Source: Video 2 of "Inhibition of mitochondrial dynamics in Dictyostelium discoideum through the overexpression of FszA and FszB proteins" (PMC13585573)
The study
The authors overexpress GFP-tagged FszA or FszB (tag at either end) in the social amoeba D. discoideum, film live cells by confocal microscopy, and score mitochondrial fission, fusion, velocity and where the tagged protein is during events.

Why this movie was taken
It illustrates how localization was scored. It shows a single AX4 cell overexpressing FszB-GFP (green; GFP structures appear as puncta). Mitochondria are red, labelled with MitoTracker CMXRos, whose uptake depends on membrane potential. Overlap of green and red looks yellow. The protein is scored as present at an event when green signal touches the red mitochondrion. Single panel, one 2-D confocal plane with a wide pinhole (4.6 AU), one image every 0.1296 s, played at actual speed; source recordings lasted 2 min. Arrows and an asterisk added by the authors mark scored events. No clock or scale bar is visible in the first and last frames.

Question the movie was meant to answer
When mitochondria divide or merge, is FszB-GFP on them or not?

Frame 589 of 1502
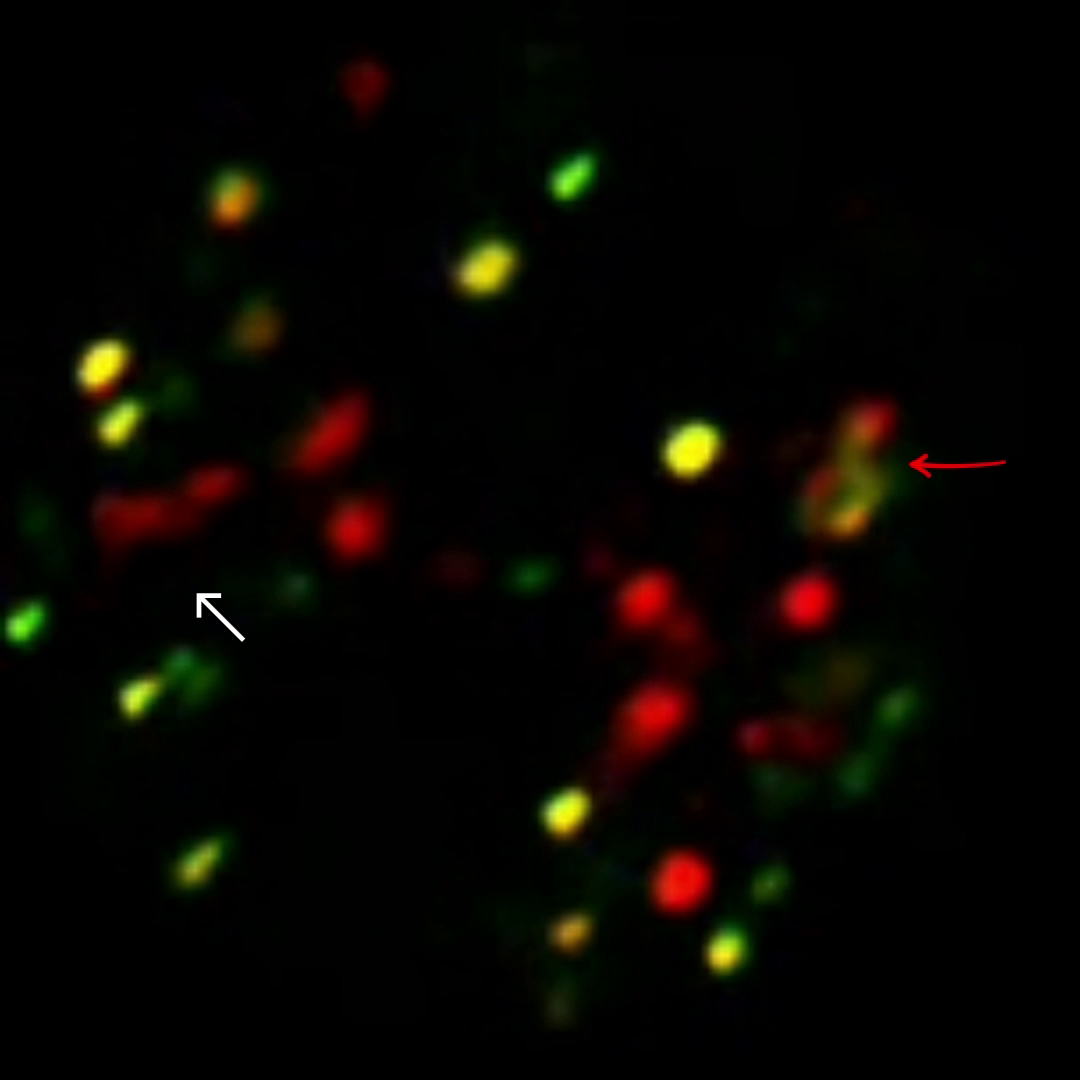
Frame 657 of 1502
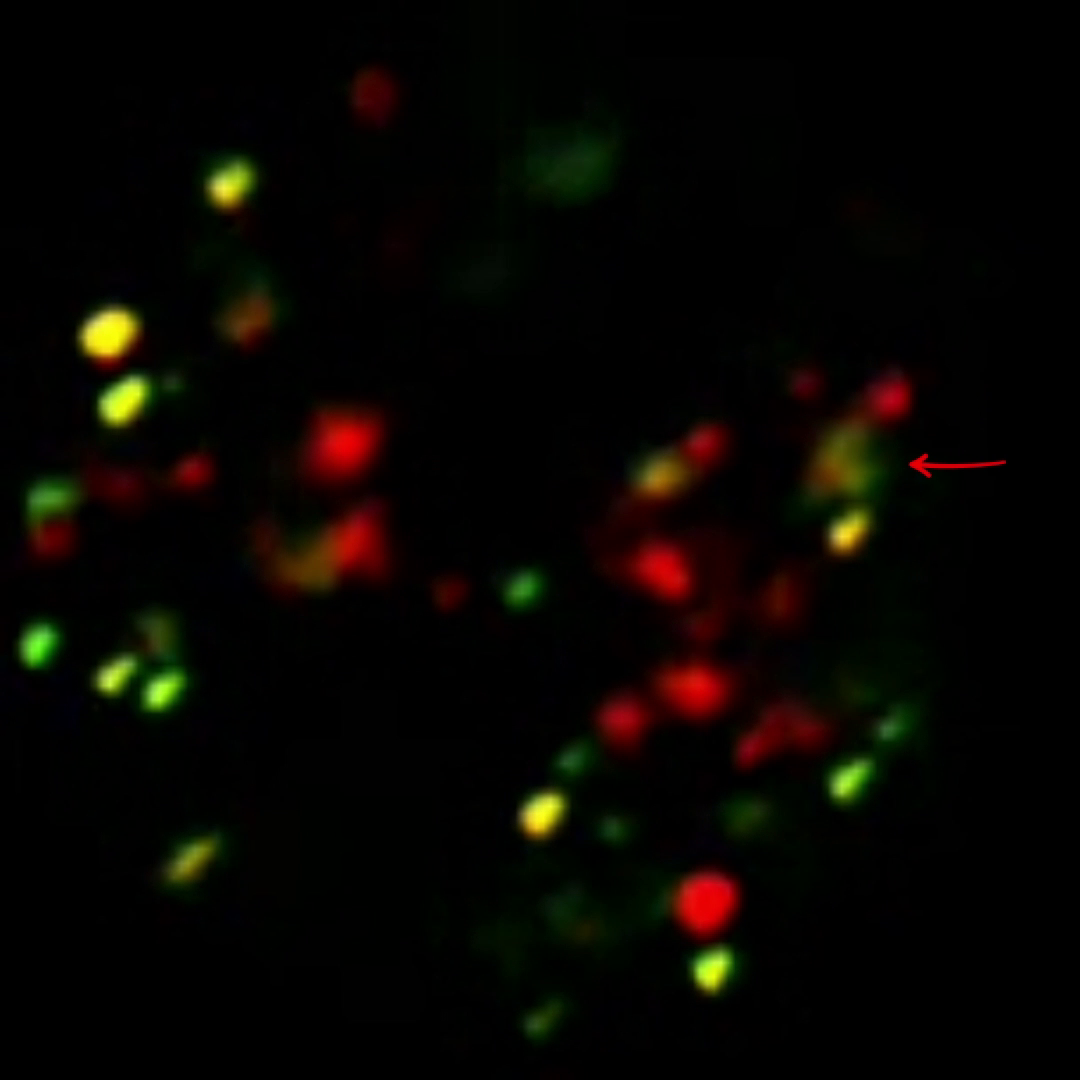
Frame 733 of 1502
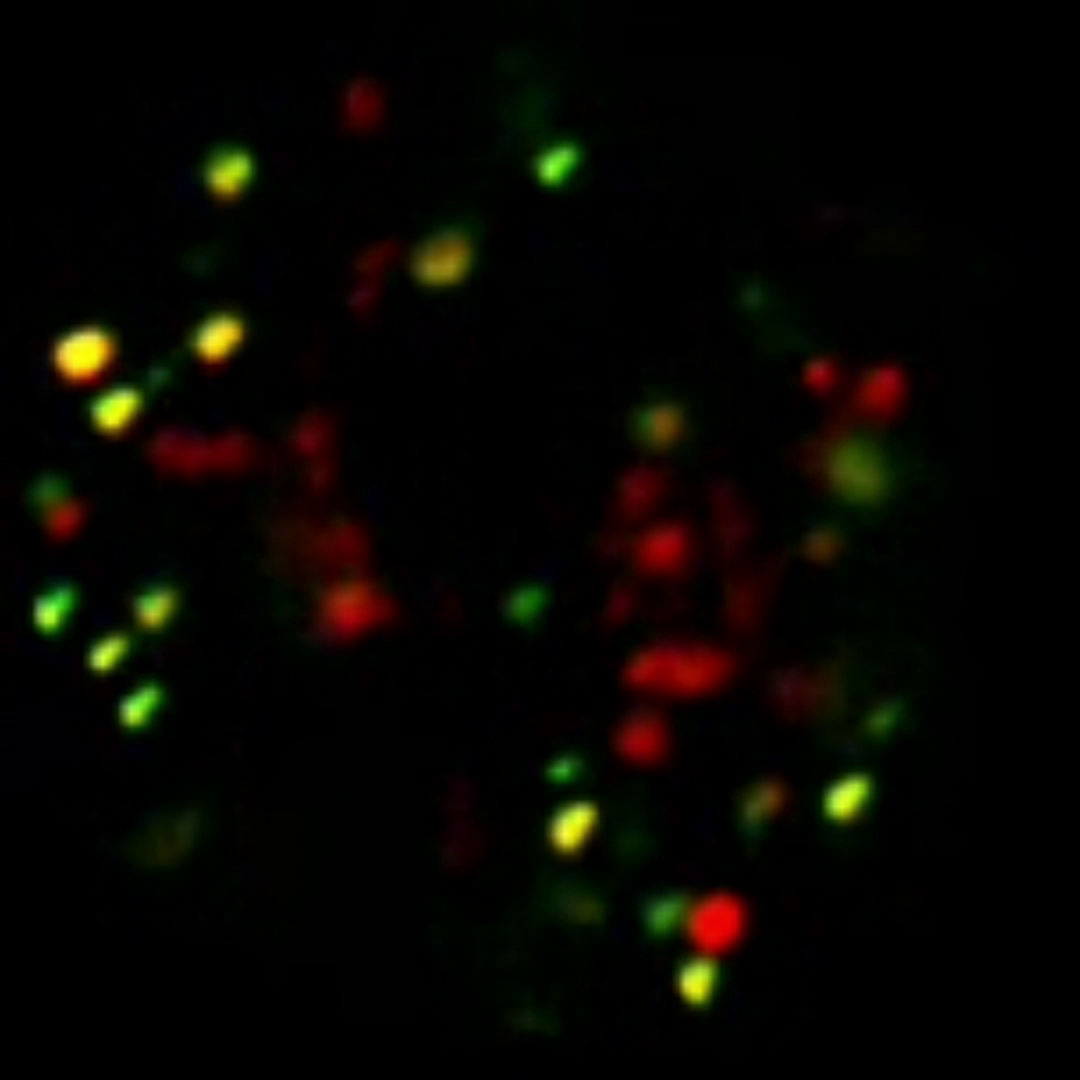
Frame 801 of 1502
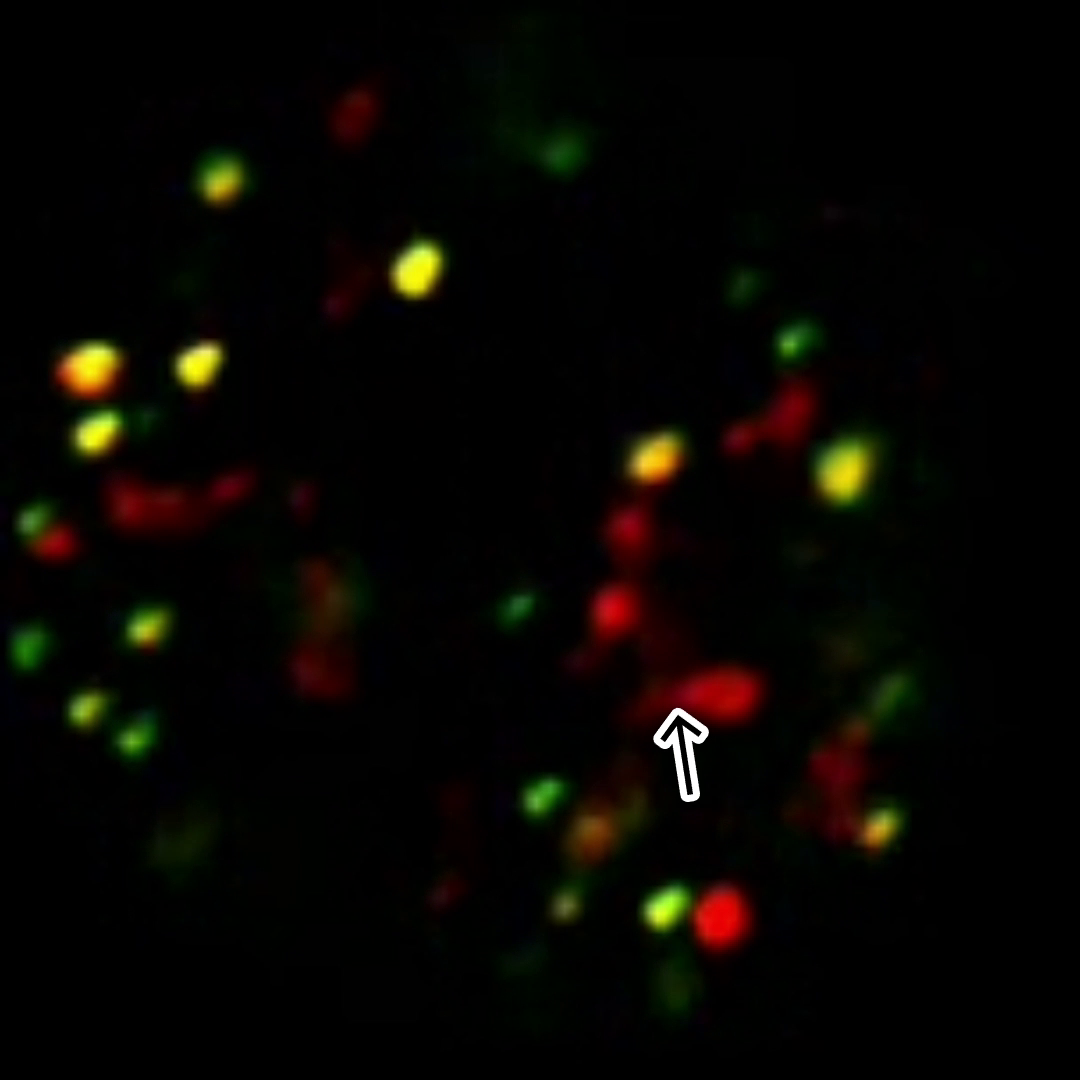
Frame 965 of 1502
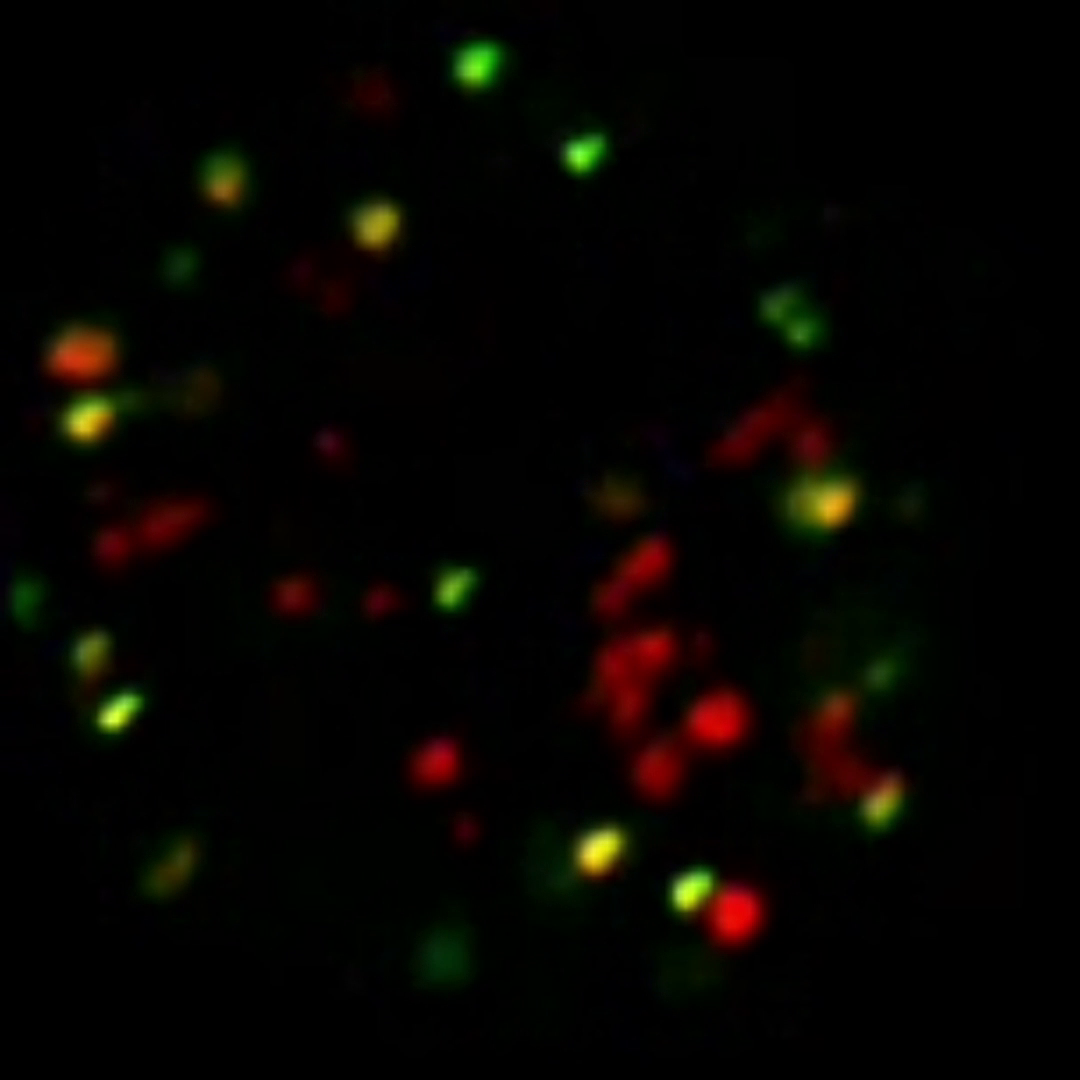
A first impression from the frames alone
Two FszB-bearing mitochondria stay paired for about 30 s without merging. Seen: a larger body and a smaller, GFP-richer one stay next to each other in nearly every sampled frame. By eye, their centre spacing stays around 1 to 1.4 body diameters while the line joining them swings back and forth. Neighbouring FszB-negative mitochondria rearrange completely in this time. The notes describe long docking only for the large round mitochondrion, so this is a second case that lasts longer and involves two FszB-bearing partners. Inference: a physical tether, a shared anchor, or two visible FszB-rich ends of one organelle with a faint middle. Crowding against the edge could also hold them together.

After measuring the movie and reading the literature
Two mitochondria travel side by side without merging
In one amoeba cell overexpressing the division protein FszB, two mitochondria carrying the protein drifted together and then stayed side by side for about 30 seconds without visibly merging, which slow, crowded mitochondria can largely explain without a special tether.

The tests that would prove a tether (a membrane label, 3-D imaging, cytoskeleton disruption, more FszB cells) cannot be run here, and the one control that could be run came out against an FszB effect.

What is seen is one pair in one cell. Two mitochondria carrying FszB-GFP near the cell edge can be followed without a break through every distinct kept image. From frame 558 to 1501, 31.4 s if the file plays at 30 frames per second as its duplicate-frame rhythm suggests, their centres stay 57-84 pixels apart. They pivot through 63 degrees and do not visibly merge; the gap between them is dark. They began 148 pixels apart and met during the movie, which argues against two ends of one organelle. So the first reader's description holds, though the spacing is nearer 1.7 measured diameters.

Is the pair special? Some numbers say so. Steps over 2 s correlate at 0.70, and green brightness co-varies at 0.73. Motion borrowed from other pairs kept them this close in only 4-7% of trials, from eight or fewer donor pairs. Other numbers say not. Their spacing is about as steady as in other close pairs, radial change over 8 s is matched even by pairs ~290-300 pixels apart, and co-motion over 8 s was equally high before they paired (0.81 against 0.80).

Does FszB matter? Unmatched, close pairs last longer here (36, 21 and 16 s) than in the AX4 movie (8.3 s). But mitochondria move less in this cell. Compared at equal displacement, with this pair excluded, closeness survives almost equally: 0.90 and 0.86, 0.75 and 0.68, 0.65 and 0.47, 0.51 and 0.43 in FszB and AX4. GFP on both partners brings no lasting advantage: 0.40 for 10 such pairs against 0.57 for 19 others at 5 s.

Slow neighbours in a crowded margin are therefore the preferred explanation, an inference. A link or shared anchor remains possible; an FszB tether is unlikely on this evidence. The green strand lies beside a third body, not between the two.

The paper's text, captions and supplement do not report pair residence; its figure images could not be opened. The nearest precedent is Dictyostelium lacking CluA, whose clustered, connected mitochondria showed no fusion within clusters. What is new is a single timed pair, not a mechanism.

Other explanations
1. Link or shared anchor not specific to FszB (~16%). For: correlated steps and green brightness, grafted-motion test. Against: as steady as other close pairs, spacing loosens to 84 px, 8 s co-motion no higher than before pairing. No cytoskeleton label.
2. FszB-dependent tether or arrested fusion (~6%). For: longest AX4 run 8.3 s against 36, 21 and 16 s. Against: most of that contrast disappears at matched displacement; no dependence on GFP; the 20.9 s pair has a GFP-negative partner; no GFP at the interface.
3. Two ends of one organelle (~8%). For: deconvolution and display thresholds can hide a faint neck, and an out-of-plane link is unseen. Against: 148 px apart early; dark gap throughout.
4. Replacement while out of focus, or an encoding artefact (~2%). Against: unbroken tracks, regular repeated frames.

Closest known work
Nearest: PMC3492061 (Schimmel et al. 2012, sections opened): cluA-null Dictyostelium mitochondria cluster and are connected, with no fission or fusion found in the clusters; authors suggest events initiated but not completed. Same: lasting apposition without merging in this organism. Different: other gene, whole clusters, no residence times. Left as new: one timed, tracked pair in an FszB-GFP cell.
PMC13585573 (source, opened): same cells, lower fusion and velocity, no pair tracking.
PMC7016976 (Vogel et al., sections opened): FszB-GFP lowers velocity, fission and fusion; authors suggest excess FszB may prevent events. No lasting pairs in the parts read.
PMC9568670 (passages opened): mitofusin variants give stable tethers that do not fuse, in mammalian cells.
PMC4801864 (word search only): no relevant passage.
PMC4332397, PMC4929004 (abstract openings only): inter-mitochondrial junctions; docking rings in yeast.

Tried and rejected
FszB-specific persistence: unmatched, 5.1 s continuous closeness was 88/122 starts (34 pairs, A-B included) versus 4/19 in AX4 (11 pairs); with A-B excluded and displacement matched, most of it goes. Dependence on GFP: 10 s survival was 0.80 (2 pairs ++), 0.88 (2 pairs +-), 1.0 (1 pair --), too few and against. Radial confinement as proof of contact: distant pairs match it. Visible bridge: none. Replacement: unbroken tracks. Whole-cell drift: A correlates only 0.10-0.40 with other bodies. Green strand as an A-B tether: it lies between B and a third body and may be an out-of-focus punctum. Pixel scale from Figure 1: image unavailable.

